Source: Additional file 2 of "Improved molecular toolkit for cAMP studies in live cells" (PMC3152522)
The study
The authors modify tools for manipulating and monitoring the second messenger cAMP in live cells. One is PACα, an adenylyl cyclase that makes cAMP in response to blue light, here fused to the red fluorescent protein mCherry (excited by green light) so that expressing cells can be identified.

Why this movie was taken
To test the construct in a live animal. A Xenopus laevis embryo, injected with mCherry-PACα mRNA in both blastomeres at the 2-cell stage, is filmed under a fluorescence dissecting microscope with alternating green (560/40 nm, Texas-red cube, excites mCherry) and blue (470/40 nm, GFP cube, excites PACα) illumination. Single greyscale panel; the paper refers to the head of the embryo when describing images taken from this movie. Labels give elapsed time and illumination colour; the clock runs from 0.0 to 50.4 s, about 0.1 s per frame. No scale is given. The embryo's stage at filming and the source of the signal under blue light are not stated. Overall brightness may change with the filter cube.

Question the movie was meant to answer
How does the embryo behave under each illumination colour, and does its behaviour differ between them?

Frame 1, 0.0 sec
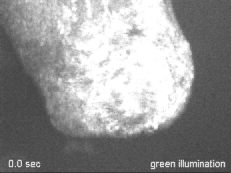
The embryo is at baseline: its cells carry mCherry-PACα, but the green light that reveals the mCherry should barely drive the cyclase. PACα comes from the alga *Euglena*, where it mediates light avoidance. Its flavin-binding BLUF domains absorb blue light and switch on the attached cyclase domains, which convert ATP to cAMP, known from other work to rise within seconds. Some activity in the dark is also known, so resting cAMP may already be slightly raised.

Because both blastomeres received mRNA, their descendants should carry the fusion on both sides. Strong signal across the blunt end of the body, apparently the head, fits wide expression, although saturation hides real differences between cells. The dimmer flank and dark patches could reflect uneven mRNA inheritance, tissue out of focus, or melanin absorbing light.

In the embryo, cAMP acts through PKA and, in some cells, cyclic-nucleotide-gated channels, so a rise could alter the excitability of neurons or muscle. *Xenopus* embryos old enough to swim bend their trunk using spinal circuits and skin sensory neurons, while epidermal cilia can make them glide. The experiment asks whether blue light provokes movement that green does not. One frame cannot show whether the embryo is still, but its sharp outline suggests no fast movement at this instant.

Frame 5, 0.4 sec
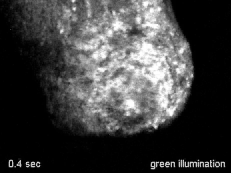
The embryo holds still through these first 0.4 s of green light: its outline and the dark patches on the head keep their positions, with no sign of a trunk bend or glide. That fits a cyclase left largely undriven, since BLUF domains absorb blue light and very little green. So short a sample cannot exclude occasional spontaneous movement, though.

The cells have not lost mCherry-PACα. The empty background darkens along with the tissue, so the fall in brightness is probably the camera adjusting its exposure.

With saturation reduced, the head shows patchy mCherry signal, with bright clusters beside dimmer areas and a weaker flank. Injected mRNA spreads incompletely and cleavage divides it unequally, so cells probably carry different doses of PACα and could make different amounts of cAMP in blue light. Pigment, yolk and tissue depth could also shape this pattern, so brightness is only a rough guide to dose.

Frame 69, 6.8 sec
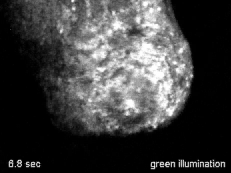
The embryo stays at rest through nearly seven seconds of green light, so the baseline is now much firmer than the first 0.4 s could make it. The head outline, the dark furrow-like line near its edge and the bright mCherry-PACα clusters keep their places, with no trunk bend, twitch or glide, and no shift beyond the slight jitter between frames.

The mCherry signal also stays steady in pattern and strength, so bleaching is negligible. Green light is therefore being absorbed by the mCherry without provoking movement, which argues against a startle to this light or to heating. Any dark activity of PACα is likewise not enough to drive visible movement.

Stillness does not show that cAMP is low, since no cAMP sensor is present. Nor does it show that the embryo can move: it could be too young to swim, or restrained. Its response to blue light will help decide.

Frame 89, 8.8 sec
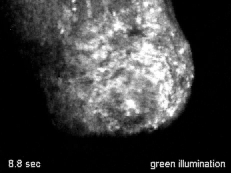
The embryo remains at rest for another two seconds of green light, extending the quiet baseline to nearly nine seconds. The head keeps its shape, and the dark line near its edge and the bright mCherry-PACα clusters hold their positions relative to one another. Any displacement is a tiny shift of the whole head, no larger than the earlier jitter. A muscle-driven bend would be expected to swing the head or distort the flank, so this is more likely passive movement of the embryo or the setup, although a slight ciliary push cannot be excluded.

The mCherry signal also stays steady, so the fusion protein remains visible without obvious bleaching. The stillness carries one caveat: most of the trunk and the tail lie outside the field, so a weak tail twitch that did not reach the head would be missed.

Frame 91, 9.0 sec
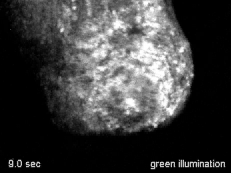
The embryo is still at rest under green light, and these 0.2 s add no response. The head and the bright mCherry-PACα clusters move together by a very small amount toward the trunk in the last 0.1 s, with no change in their spacing and no distortion of the flank. A twitch would be expected to bend or squeeze the tissue unevenly, so this looks like a passive shift of the embryo or the setup, as in the earlier jitter, although a faint pull from the unseen trunk cannot be ruled out.

The mCherry pattern also holds, so the cyclase-carrying cells are unchanged while PACα is probably still little driven. This small displacement sets a useful threshold: movement under blue light should be clearly larger, or should deform the body, before it is attributed to cAMP.

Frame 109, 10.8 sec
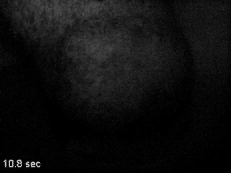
The embryo has just passed through a dark gap between the two lights and shows no sign of a response. Green light is gone by 9.2 s, and nearly all of the next 1.6 s is black apart from a faint mCherry view at 9.9 s. The small whole-head shift seen before the gap grew to about 1.5% of the head's width at 9.1 s, without turning the head, but at 9.9 s the mCherry clusters are back in their original places. That points to a passive nudge. The loss of light also left no lasting movement, although in hatchling *Xenopus* dimming can drive swimming circuits within about 0.1 s (PMC9810627). The bath may not have been fully dark, and a twitch in the unlit frames would be missed.

This frame carries no illumination label, so whether blue light has begun to drive PACα is unknown. If it has, the BLUF domains would switch on the cyclase and cAMP would start to climb, but nothing here reports that rise. The head's faint dark rim lies close to where its edge was in green.

The cells have not lost their fusion protein. The clustered mCherry pattern has given way to a weak, smoother glow from mid-head and the previously dim flank, with a faint haze outside the body. That different distribution suggests another light source, probably scattered light or autofluorescence from yolk-rich tissue, so its brightness should not be read as PACα dose or cAMP.

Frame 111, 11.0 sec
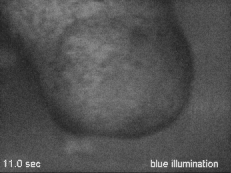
The embryo is now under blue light, so PACα should be switching on, but it has not yet moved. In the 0.1 s between the first labelled blue view and this one, the head's edge and internal patches keep their positions, with no bend or twitch. The pathway would need longer: BLUF domains respond quickly, but cAMP must still accumulate before PKA or channels can change neuron or muscle activity. This stillness therefore says little about the cyclase, though it gives no sign of an instantaneous startle to the colour change.

The glow resembles the pattern at 10.8 s, so blue light was probably already on then, before the camera brightened the image; activation may have begun slightly before the label. The head's dark rim now stands out against similarly bright surroundings. Pigmented surface tissue absorbing scattered light could produce this, with autofluorescence contributing inside; it is not a readout of cAMP.

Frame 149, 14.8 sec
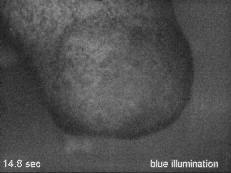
The embryo remains at rest through almost four seconds of blue light, so PACα has had time to start making cAMP without yet causing visible movement. The head's dark rim, the line near its edge and the internal patches stay in place, with no bend, twitch or glide. Slight changes in fine mid-head texture in the latest view do not exceed the threshold set under green light.

This argues more strongly against a fast startle to blue light, whether through the embryo's own light-sensitive cells or heating. It does not rule out a cAMP effect. In *Xenopus* oocytes expressing PACα, blue light raises cAMP enough to open PKA-dependent channels, but cAMP must first outpace its breakdown by phosphodiesterases, and phosphorylation adds delay. Here, cAMP may still be climbing, may be too low in the relevant neurons or muscle, or may act without causing movement. Whether this embryo can move at all is also still unknown.

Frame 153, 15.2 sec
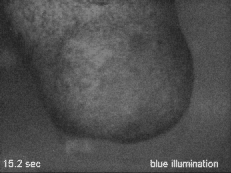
The embryo makes its first clear movement, a brief twitch about four seconds into blue light. After holding still at 14.9 s, its head smears at 15.0 s as it swings to one side, lies displaced the opposite way at 15.1 s, and is nearly back by 15.2 s, settled slightly farther from the trunk. The specks outside the body stay put, so the embryo moved rather than the dish. This far exceeds the green-light jitter, and its speed points to muscle contraction rather than ciliary gliding. It also answers the earlier doubt: this embryo is able to move.

The swing and return suggest a trunk bend, perhaps with opposite sides contracting in turn, though the muscles responsible are out of view. The delay fits PACα-made cAMP building up until PKA or cyclic-nucleotide-gated channels make neurons or muscle more excitable. A spontaneous twitch or a delayed native light response remains possible; one event cannot separate these.

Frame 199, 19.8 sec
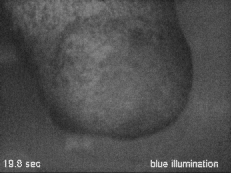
The embryo settles after its twitch and shows no further strong bend, although blue light should still be driving PACα. It holds about 2% of the head's width farther out until 15.6 s, then draws part of the way back by about 15.9 s. This step is quick and slightly blurred, so it could be a second, weak contraction as easily as muscle relaxing. The head does not return to its old pose: it stays turned by nearly three degrees, so the twitch changed the embryo's orientation or the curve of its trunk. The slight shifts from 19.2 to 19.8 s are shared by the specks outside the body, so they are setup movement.

Any rise in cAMP has therefore not produced sustained swimming. It could instead make an occasional burst of motor activity more likely, or phosphodiesterases could be limiting it; the movie cannot tell. One bout in nine seconds of blue light, against none seen in nine of green, is also still compatible with spontaneous movement. This pause weakens the case for continuous drive without excluding a cAMP effect.

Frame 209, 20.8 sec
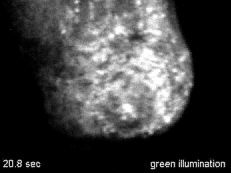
The embryo has returned to green light and lies still, so the drive on PACα should now be falling away. In other work, blue-activated PACα reverts to its dark state within seconds to tens of seconds, and phosphodiesterases then clear the cAMP. Some may therefore linger here, making this less clean a baseline than the first green period.

The head lies close to where it was at the end of blue light. Compared with the first green period, however, it is turned by about three degrees and sits about 2% of its width farther out, so the pose left by the twitch has lasted. No twitch is visible; a jolt at 20.7 s moves the whole head sideways by about 1% of its width, without turning it, and largely reverses by 20.8 s, which fits disturbance of the setup. A brief movement in the dark half-second from 19.9 to 20.4 s could have been missed.

The clustered mCherry pattern is back, so the blue exposure has not visibly destroyed the fusion protein. Its brightening over a few tenths of a second is far too fast for new protein and probably reflects the light and camera settling. Continued stillness in green would strengthen the link between blue light and the twitch.

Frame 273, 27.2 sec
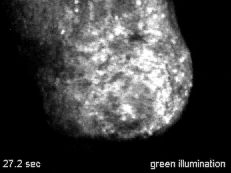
The embryo stays at rest through more than six seconds of renewed green light, as expected if the motor drive has faded or was never sustained. The head outline, the dark line near its edge and the mCherry-PACα clusters hold their places throughout, with no twitch, glide or change of posture in this interval, and only passing whole-head shifts well under 1% of the head's width. The finer grain after 20.8 s is a gain in image sharpness, not a change in the cells.

PACα should be reverting to its dark state while phosphodiesterases clear cAMP, but neither step is visible. Any cAMP left over from the blue period is evidently not enough to keep the embryo moving.

The mCherry signal holds steady, so the cells still carry the fusion protein. Quiet in green on both sides of the blue period favours a link between blue light and the twitch, but only modestly: a single spontaneous twitch would fall in the blue period by chance about one time in three.

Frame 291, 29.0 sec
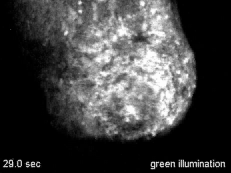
The embryo now drifts slowly under green light, without a muscle twitch. The whole head slides sideways and slightly away from the trunk over 1.8 s, by about 2% of its width, clearly beyond the earlier jitter. The mCherry-PACα clusters, the dark line near the edge and the flank keep their spacing, and the head turns by only about a quarter of a degree. The blue-light twitch, by contrast, swung the head out and back within about 0.2 s and left it turned by nearly three degrees.

The slow pace would suit propulsion by epidermal cilia, but *Xenopus* embryos usually glide head-first and this movement is mostly sideways. Passive movement is more likely. In the last half-second of blue light, the embryo and the specks outside it shifted together, so movement of the dish or the setup is a good candidate here too. No tissue-independent landmark is visible in green to settle this.

In other ciliated epithelia, cAMP can quicken beating, but nothing here ties the drift to leftover cAMP. It does show that displacement alone is not evidence of motor activity; a fast swing or turn of the head remains the better sign.

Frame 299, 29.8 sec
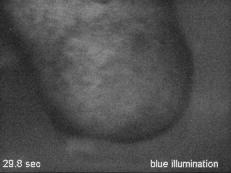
The embryo is entering its second blue exposure and has not visibly responded. The dark patch near the trunk lies almost exactly where it was under green, and the head's rim is close to its former edge, with no bend or lasting change of posture. The embryo's sideways distance from the hazy spots outside it is about the same as in the first blue exposure. The slow drift seen in green has therefore either reversed or, more likely, carried the whole view along, embryo and surroundings together. Most of this 0.8 s changeover is dark, so a twitch that returned to rest could have been missed.

PACα should be switching on again, perhaps with some cAMP left from the first exposure, but blue light has only just arrived: it shows briefly at 29.5 s, is dark again, and returns in this frame. Since the first twitch took about four seconds, stillness now is uninformative; another twitch after a similar or shorter delay would strengthen the link to blue light.

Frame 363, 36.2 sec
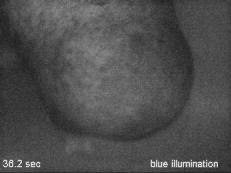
The embryo rests for more than six seconds of this second blue exposure, then makes a small, quick movement. Through 36.1 s the head's rim, the dark patch near the trunk and the line along the edge keep their places, even though PACα has been driven for longer than the roughly four seconds that preceded the first twitch. That weakens the idea of a fixed delay between light and contraction. cAMP may instead raise the chance of a motor burst, or the first twitch may have been spontaneous.

Within 0.1 s, at 36.2 s, the blunt rim draws back toward the trunk by about 1% of the head's width and the head appears to turn by one to two degrees, while the hazy spot outside the body barely moves. The displacement is small, but earlier jitter never turned the head measurably, so this is probably the start of a muscle twitch. The softened texture fits tissue moving during the exposure, although compression may contribute to it.

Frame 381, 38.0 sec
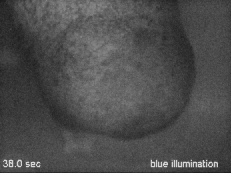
The embryo carries the small movement at 36.2 s on into a short bout under blue light. The head rocks back the other way at 36.3 s and jerks again, with blurred texture, at 36.4 and 37.0 s. Over this bout the whole head is drawn toward the trunk by about 2% of its width and slightly less to one side, ending about one degree turned, while the hazy spot outside hardly follows. These quick, reversing turns point to trunk muscle moving the head, unlike the slow, rigid drift at 29.0 s. From 37.1 s the embryo holds nearly still until 38.0 s in its new pose.

The bout begins a little over six seconds into blue light, against four for the first, so PACα-made cAMP may make motor bursts likelier rather than trigger them at a fixed delay. Two bouts in blue and none seen in green strengthen the link, but with blue filling nearly half the time so far, chance could place both there about one time in four. A native response to blue light would also fit.

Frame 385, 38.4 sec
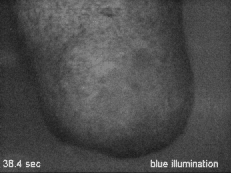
The embryo makes its strongest movement so far, more than eight seconds into this blue exposure. Still at 38.0 s, its head blurs at 38.1 s as it swings to one side and forward, has crossed to the opposite side and advanced by 38.2 s, then returns toward the midline by 38.4 s. The sideways swings cancel, but the head ends about 10% of its width farther forward and turned by about five degrees, bringing a dark patch from nearer the trunk into view. The haze beside the flank stays put, so the embryo moved rather than the dish.

Only muscle is likely to act this fast. Swings to both sides with a net advance suggest alternating trunk bends pushing on the medium, like a brief swimming episode, although the muscles are unseen and straightening of the trunk could also carry the head forward. Hatchling *Xenopus* swim with 10 to 25 left-right cycles per second (PMC5669369), so views 0.1 s apart cannot count the beats.

Coming one second after the last small jerk, this fits motor circuits made more excitable as PACα-made cAMP builds up. Three blue movements against no twitch seen in green would be chance about one time in nine if independent, but the last two may be one bout.

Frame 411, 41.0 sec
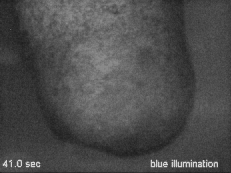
The embryo comes to rest after its strong stroke and does not swim on, although PACα has now been driven for more than eleven seconds. The head eases a little farther sideways by 38.8 s, probably as trunk muscles relax or the body coasts to a stop. It then stays nearly fixed, with slight wobble. The small draw-back toward the trunk by 41.0 s is largely shared by the haze outside the body, so it is mostly movement of the setup.

Most of the advance and the new orientation remain, with the dark patch from nearer the trunk still in view. After the first twitch, the head drew partly back within a second; holding its place for over two seconds here better fits a stroke that moved the whole embryo, though a lasting change in trunk posture is possible.

cAMP is probably still raised, so the pause again suggests that it makes brief bursts likelier rather than driving continuous swimming. The motor circuit may be resting between bursts, but spontaneous bouts would also look like this.

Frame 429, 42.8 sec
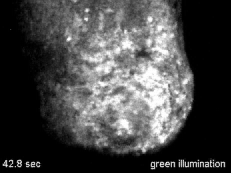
The embryo is back in green light and at rest, so PACα is losing its drive just after the most active stretch of the movie. Its blunt end and side edges lie close to where they were at 41.0 s. The mCherry-PACα clusters and the dark patch among them keep their spacing, settling together by less than 1% of the head's width between 42.5 and 42.8 s. The advance made by the strong stroke has therefore largely lasted into green, which further favours a real displacement of the embryo over a passing contraction.

The stillness itself says little yet. Only a few tenths of a second are clearly visible, and a twitch during the dark second of the changeover could have been missed. After some eleven seconds of blue light, leftover cAMP could also outlast the illumination until PACα reverts and phosphodiesterases clear it. An early twitch in green would thus not disprove a cAMP effect, whereas prolonged quiet would repeat the earlier blue-to-green contrast. The clustered mCherry signal returns, so the fusion protein survives the second exposure.

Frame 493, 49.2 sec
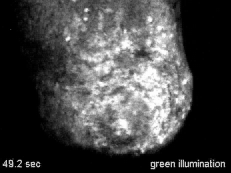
The embryo stays quiet through more than six seconds of green light, repeating the calm that followed the first blue exposure. The head outline, the dark line near its edge and the mCherry-PACα clusters keep their spacing, the head does not twitch, and the slow sideways creep is no larger than earlier jitter.

This fits motor drive fading as PACα reverts and phosphodiesterases clear cAMP, although leftover cAMP may simply be too low to trigger a burst. All visible twitches still fall in blue, which fills a little under half the movie; chance would place two independent bouts there about one time in five, three about one in twelve.

A native response remains possible, but a simple reaction to the light change is less likely. In *Xenopus* tadpoles, dimming detected by the pineal eye drives swimming circuits within about 0.1 s (PMC9810627), whereas these bouts began about four and six seconds into steady blue light. Tadpoles also start swimming spontaneously (PMC5669369). Uninjected or mCherry-only embryos under the same lights would separate these explanations.

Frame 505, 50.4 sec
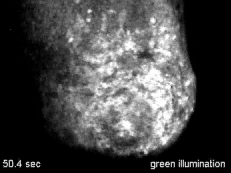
The embryo stays at rest until about 50.0 s, then its whole head slides sideways and slightly away from the trunk by just under 2% of its width over the last 0.4 s, without twitching. The mCherry-PACα clusters, the dark patch and the line near the edge move together, and the head does not turn or bend measurably, whereas the two stronger blue-light bouts left it turned by about three and five degrees. Small shifts of the whole head also came at the end of each earlier light period, and in blue the surroundings shared them. Passive movement as the setup was handled is therefore likely. The movie ends before any return could be seen, so the first moment of a muscle contraction is not fully excluded.

If it is passive, the contrast holds: brief bouts occur in both blue exposures, with no clear twitch in three green periods. That fits PACα-made cAMP making motor circuits more excitable, probably through PKA or cyclic-nucleotide-gated channels. With few bouts, no cAMP readout and no uninjected control here, spontaneous movement or a native light response cannot be excluded.

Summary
This *Xenopus* embryo carries PACα, a cyclase that blue light switches on through its flavin-binding BLUF domains. The resulting cAMP could act through PKA or cyclic-nucleotide-gated channels to make neurons or muscle more excitable, though the movie reports no cAMP. Under green light (0 to 9.1 s), mCherry reveals patchy expression and the embryo rests. After a mostly dark gap, blue light runs from about 10.8 to 19.8 s. At 15.0 s the head swings out and back within about 0.2 s, too fast for cilia and so probably driven by trunk muscle, and stays turned by nearly three degrees. The embryo is then calm, including through the second green period (20.5 to 29.0 s), apart from a slow, rigid drift from 27.3 s. In the second blue exposure (about 29.8 to 41.1 s) it rests until 36.1 s, makes a small rocking bout at 36.2 to 37.1 s, then its strongest stroke at 38.1 to 38.4 s, swinging to both sides and advancing by about 10% of the head's width. It rests in the last green period (from 42.4 s) until a rigid slide at 50.0 to 50.4 s. Short dark gaps separate the lights.

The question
The movie answers this partly. Behaviour differs between the colours: the embryo rests in green, whereas brief, fast movements occur in both blue exposures (15.0 to 15.2 s, 36.2 to 37.1 s, and 38.1 to 38.4 s). It does not swim continuously in blue. The green slides by 29.0 s and at 50.0 to 50.4 s hardly turn the head. Similar shifts end every light period, and in blue the surroundings shared them, so they are probably handling of the setup, although the last slide is cut off. With blue filling slightly under half the movie, chance would place two independent bouts there about one time in five. PACα-made cAMP is a plausible cause. A pineal response to dimming would be expected within about 0.1 s (PMC9810627), far sooner than these bouts, but without a cAMP readout or uninjected control, spontaneous movement or another native light response cannot be excluded.

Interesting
1. The embryo moves in short bursts, about 4 s into the first blue exposure and 6 and 8 s into the second. cAMP may raise the chance of a motor burst rather than trigger one at a fixed delay. I have low confidence from so few events. Many timed pulses in PACα, mCherry-only and uninjected siblings, with a cAMP sensor, would test it.

2. The embryo ends farther forward and turned by about eleven degrees from its first pose. It gains about three degrees at the 15 s twitch and five to six across the 36 to 38 s movements, with the rest unassigned, while it hardly turns during the green slides. Turning therefore separates its own movement from drift better than displacement does. I am confident of the turn, less so of whether the embryo swam or re-curved its trunk. Whole-body filming at several hundred frames per second, with fixed landmarks, would show this and resolve the 10 to 25 cycles per second of tadpole swimming (PMC5669369).

3. The mCherry-PACα signal is mosaic, with bright clusters beside dim areas. If this reflects unequal mRNA inheritance, cells may make different amounts of cAMP. I am moderately confident of unequal dose, given pigment and depth. Injecting single blastomeres and illuminating restricted regions could show whether skin, neurons or muscle drive the movements.

